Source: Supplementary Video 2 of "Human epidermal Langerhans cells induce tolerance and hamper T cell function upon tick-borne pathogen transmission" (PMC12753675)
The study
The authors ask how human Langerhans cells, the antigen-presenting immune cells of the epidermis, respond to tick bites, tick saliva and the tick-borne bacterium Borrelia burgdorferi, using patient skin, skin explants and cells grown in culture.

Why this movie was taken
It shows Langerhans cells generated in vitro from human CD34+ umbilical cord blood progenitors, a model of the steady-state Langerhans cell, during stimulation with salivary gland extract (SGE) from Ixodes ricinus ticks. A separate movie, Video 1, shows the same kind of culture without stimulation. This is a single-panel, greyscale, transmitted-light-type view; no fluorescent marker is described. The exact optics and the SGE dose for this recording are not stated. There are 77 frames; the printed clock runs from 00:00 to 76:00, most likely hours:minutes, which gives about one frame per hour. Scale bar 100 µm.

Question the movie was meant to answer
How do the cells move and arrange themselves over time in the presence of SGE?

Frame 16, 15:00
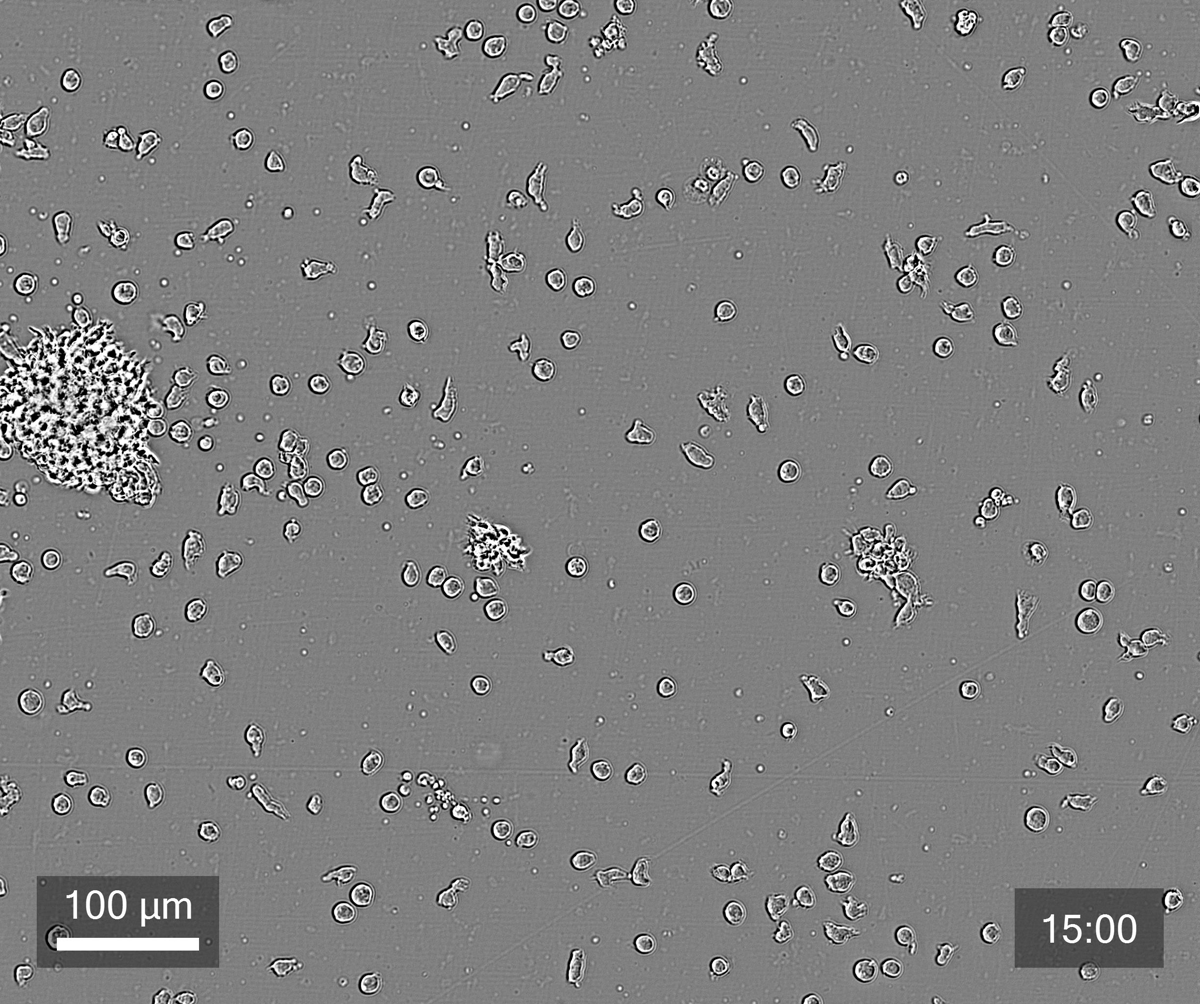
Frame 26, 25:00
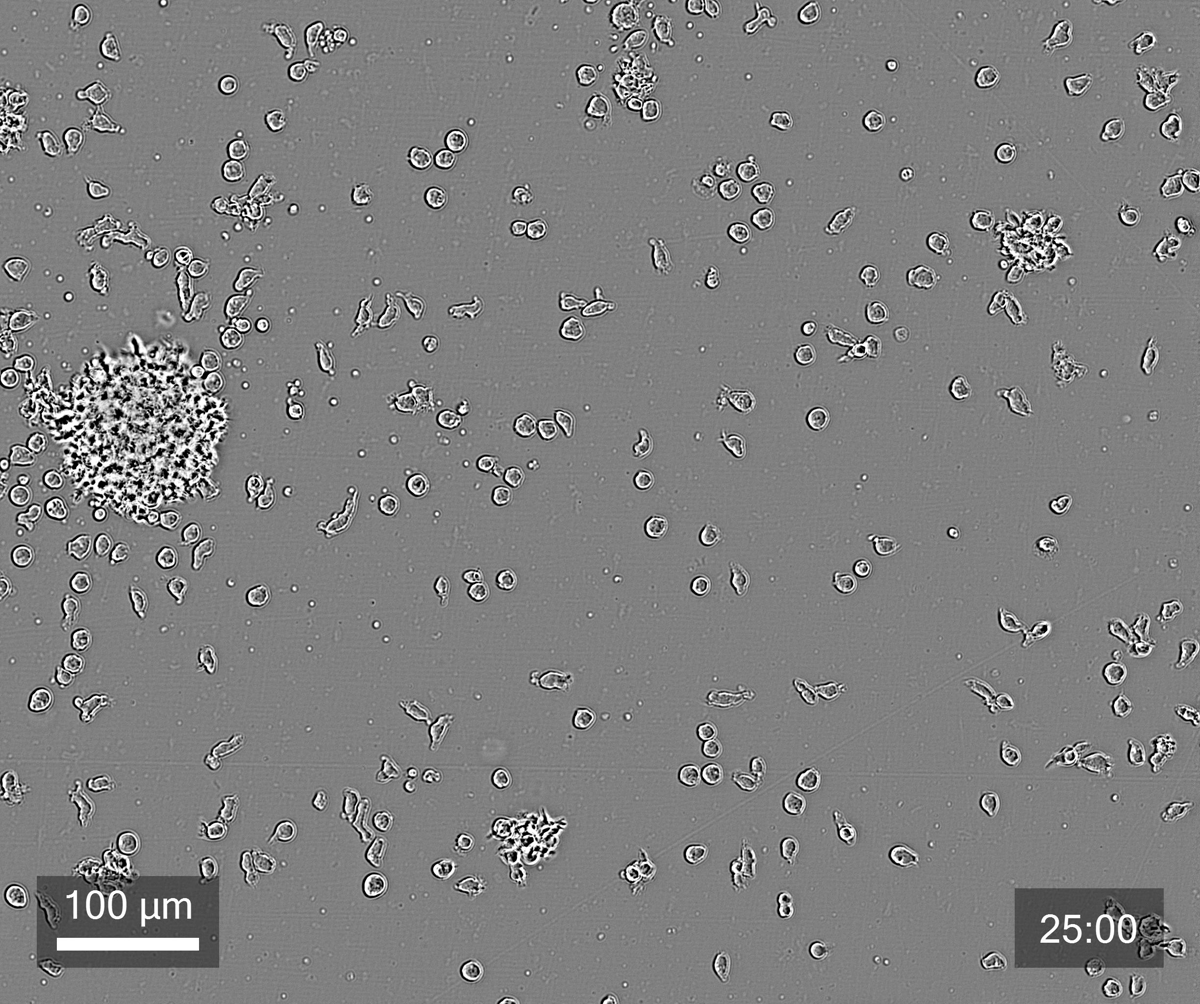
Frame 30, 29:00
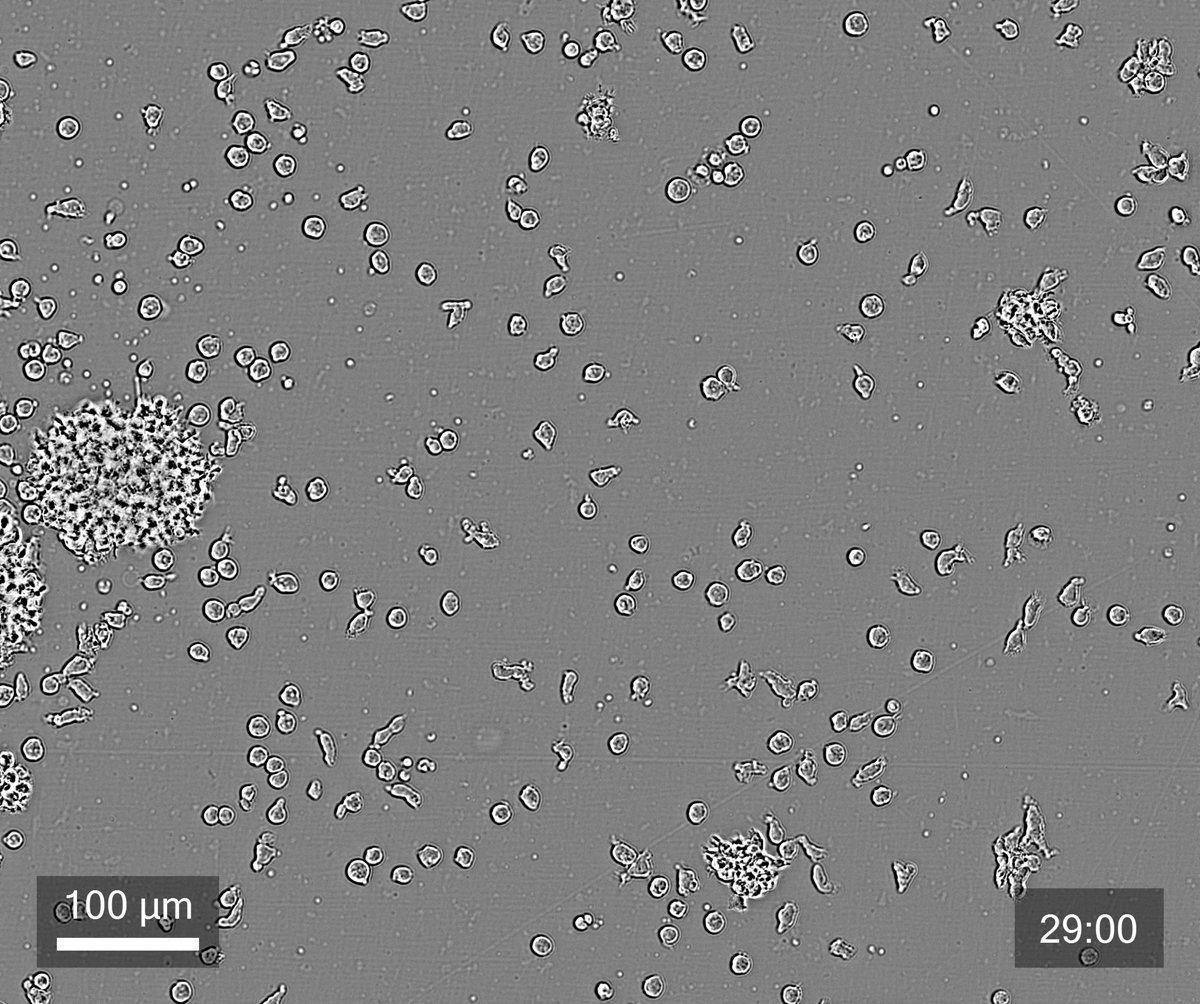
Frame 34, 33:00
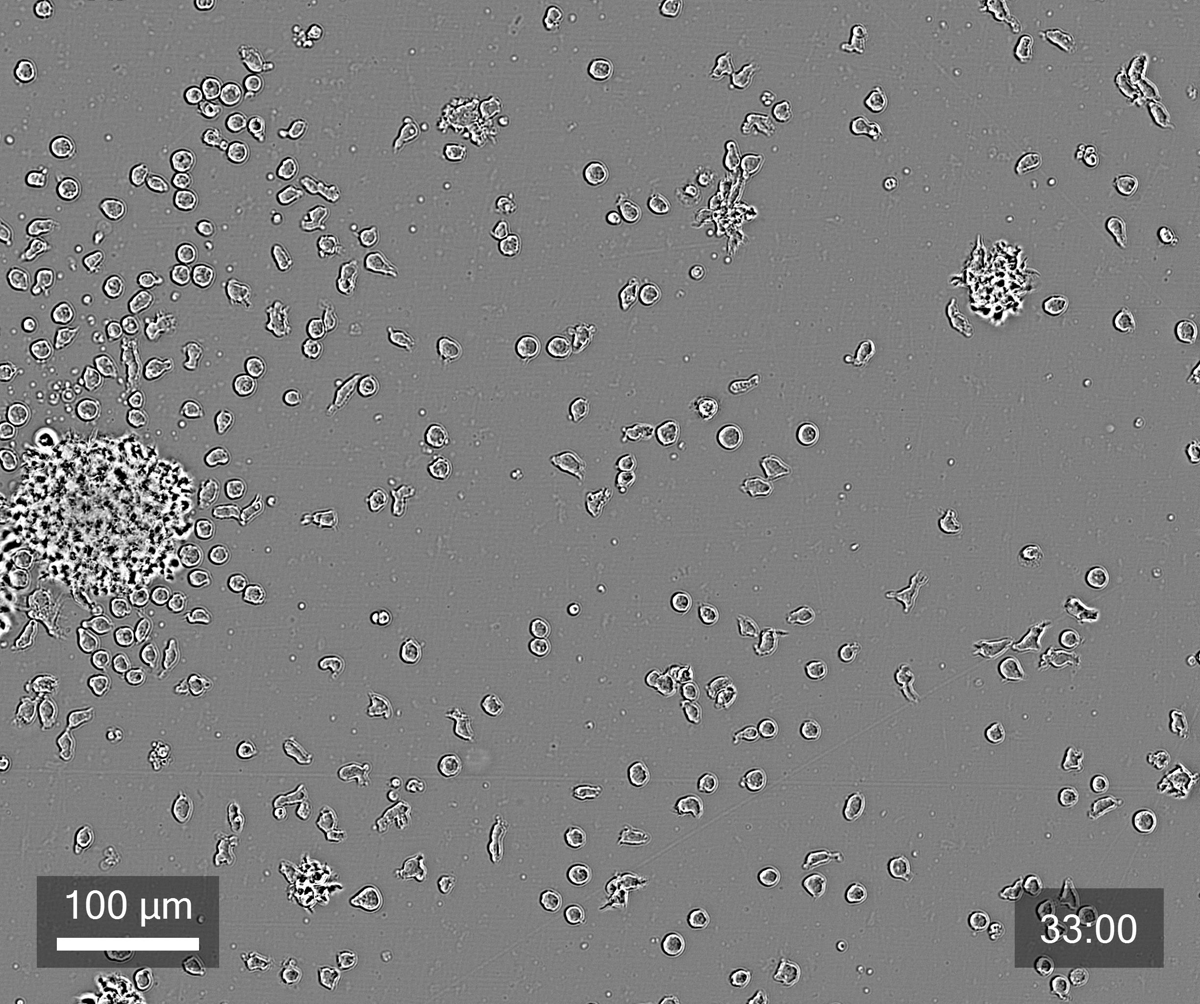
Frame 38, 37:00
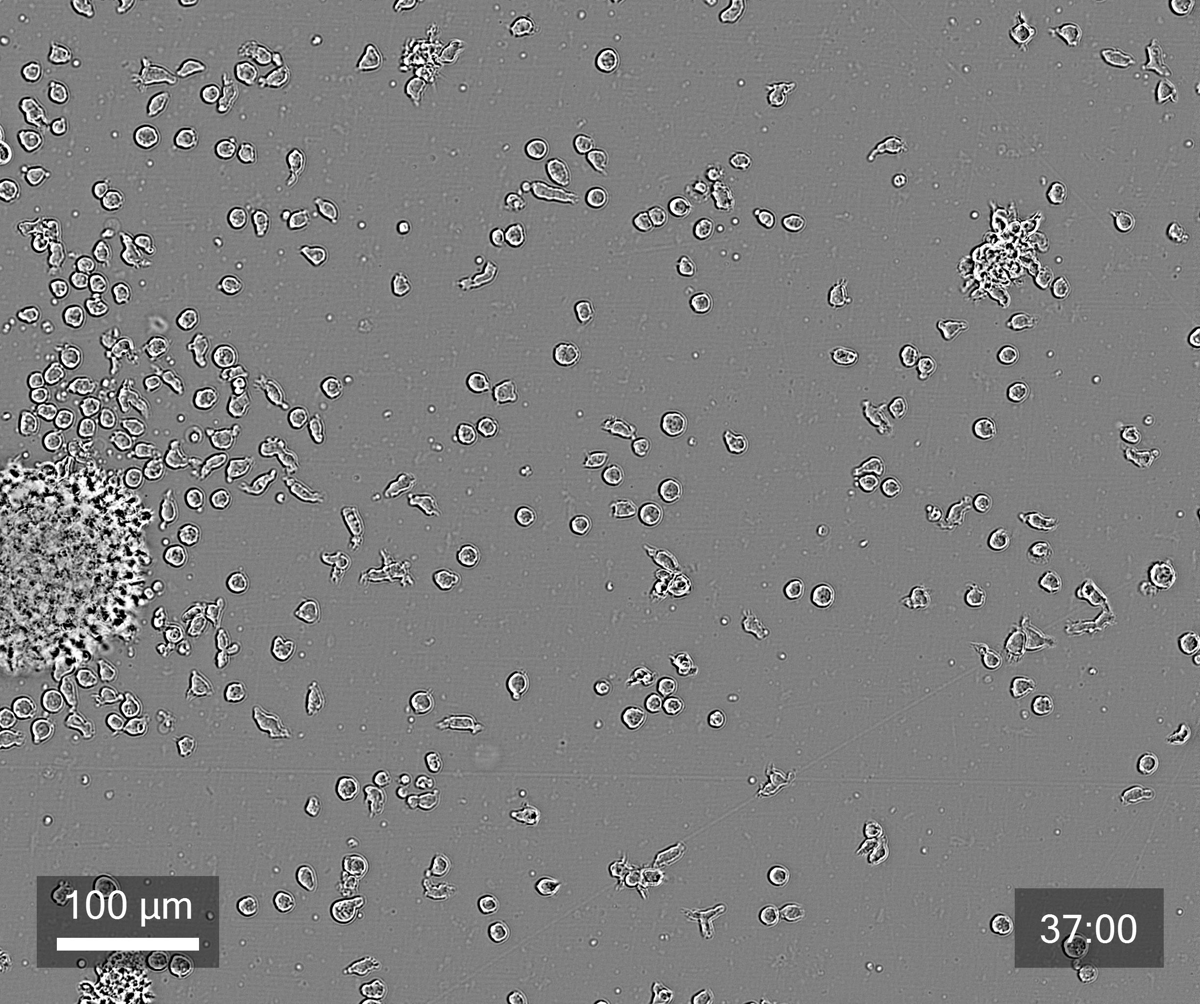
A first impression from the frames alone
Loose cells and sub-cellular bodies accumulate together on one side of the large aggregate, the side toward which fast groups travel. Small round bodies already dot the upper flank around 15:00-19:00, and many more lie there with crowded single cells from about 29:00 to 60:00, while the lower and outer flanks are usually emptier. Non-motile particles sharing the crowd's position raises a simple alternative to chemoattraction: slow convection that leaves material on the lee side. The fastest compact groups (13:00-17:00, 25:00-28:00) also move mostly toward that side. Alternatively the crowding cells shed the bodies, or a source lies beyond the field. The notes describe the collar but not its one-sidedness or the co-accumulation.

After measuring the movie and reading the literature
Cells and debris crowd one side of aggregate
In one tick-saliva-treated culture, loose Langerhans cells and small round debris were denser above one large cell aggregate than below it, most clearly from 38 to 60 hours; debris that stayed attached did not creep, one of two aggregates in the untreated culture was also one-sided, and the cause remains untested.

The decisive tests, inert beads, plate rotation and a death marker, cannot be run on this recording. What follows is an uneven pattern around one aggregate, cause untested.

Human Langerhans cells grown from cord blood form round aggregates with loose cells around them. The first reader saw loose cells and small bodies gathering above the large aggregate under tick salivary extract, and offered a slow current as a simple cause.

The crowd is there. Within 60 um of the rim, cells were denser above than below in 23 of 23 frames from 39 to 61 (12.5 against 6.9 per 10^4 um2). Earlier the near-rim difference was absent, and both flanks crowded in frames 30-38, but farther out a modest upward bias existed from the start (15 of 15 frames in 1-15). Bodies were also denser above, 17 of 20 frames from 39 to 61 after removing permanent marks. Those marks are themselves biased upward. Cells and bodies share a side but do not rise and fall together: their asymmetries correlate at -0.29 near the rim and 0.03 farther out. The cell excess spans only about 100 um at the image edge.

Is it a current? Attached bodies showed no creep (0.00 +/- 0.09 um/h near the flank), and an injected drift of 1-5 um/h was recovered. Drift of 50 um/h or more was not, so fast flow is untested by the bodies. In favour of flow, three of three fast groups followed by eye travelled up, and 8 of 9 automatic steps above 120 um/h did, some of them mislinked. Against it, two groups of similar size stayed put in the same frames, unless they were better attached.

I favour local uneven supply and retention among neighbouring aggregates, at about 55%; this is inference. Aggregates enter at lower left around frames 29-34 and one is visible at upper left from about frame 53, after the crowd formed. In the unstimulated movie one of two aggregates is strongly one-sided (17 of 17 frames), the other slightly the opposite way. So strong one-sidedness can occur without extract, but is not general.

The paper describes smaller clusters under extract; no passage I read discusses direction or debris. Its Fig. 3G still at 45:00 shows an uneven crowd in a field that is not Video 2 at that time. Apoptotic blebs attract phagocytes elsewhere (PMC8213124), but attraction is not shown here. I score it low: real, single, and probably ordinary.

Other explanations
1. MEDIUM FLOW with lee-side deposition, about 20%. For: three of three runs up by eye; 8 of 9 automatic steps above 120 um/h up (some mislinks). Against: no creep of attached bodies; similar-sized groups in the same frames stayed. Limit, decisive: the body test is blind to flow of 50 um/h or more and attached bodies would not move anyway; the 201 up / 228 down non-stationary pairs have no power at hourly sampling. Groups could differ in attachment.
2. BODIES AS ATTRACTANT or a common local source, about 8%. For: blebs attract phagocytes in PMC8213124. Against: no far-field association, no temporal relation.
3. AGGREGATE MOVED and left its collar, about 10%. For: registered centre went from y 409 px (frame 16) to 537 px (frame 40), about 90 um, partly by merging. Against: excess lasts some 20 h longer; collar cells are mobile (6% v 12% stay within 4 um/h).
4. JITTER, FOCUS, MASKING, about 7%. Jitter is removed and the crowd is plain by eye, but the rim mask absorbs collar cells in some frames and permanent marks add to body counts.

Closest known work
Nearest: PMC8213124 (opened in passages): apoptotic blebs attract phagocytes through bound chemokines. Same: small bodies beside motile immune cells. Differs: tested attraction with mouse thymus blebs; here attraction is untested.
PMC12753675 (source, opened in passages): same movie; cluster dispersal, not polarity or debris.
PMC11355451 (opened in passages): frame jitter from stage relocation on an Incucyte; the same kind of jitter, no cell accumulation.
PMC8033042 (not opened; abstract start): dendritic cells in a known CCL19 gradient.
Left as new: only that one side of one aggregate rim was denser in cells and bodies. Searches on convection and CD34+ Langerhans live imaging gave nothing closer.

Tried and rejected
First segmentation merged collar and aggregate; replaced. Annular scoring of Video 1 absorbed the crowd; replaced by strips. Registration window of +/-30 px was too small; widened. A field-wide top-bottom gradient is weak away from the left edge. Nearest-distance test of bodies to cells is confounded because touching bodies merge with cells; not used. My earlier claims that the bias is only late, that body excess precedes cell excess, and that Video 1 shows general one-sidedness were withdrawn after rechecking checks and running a check.

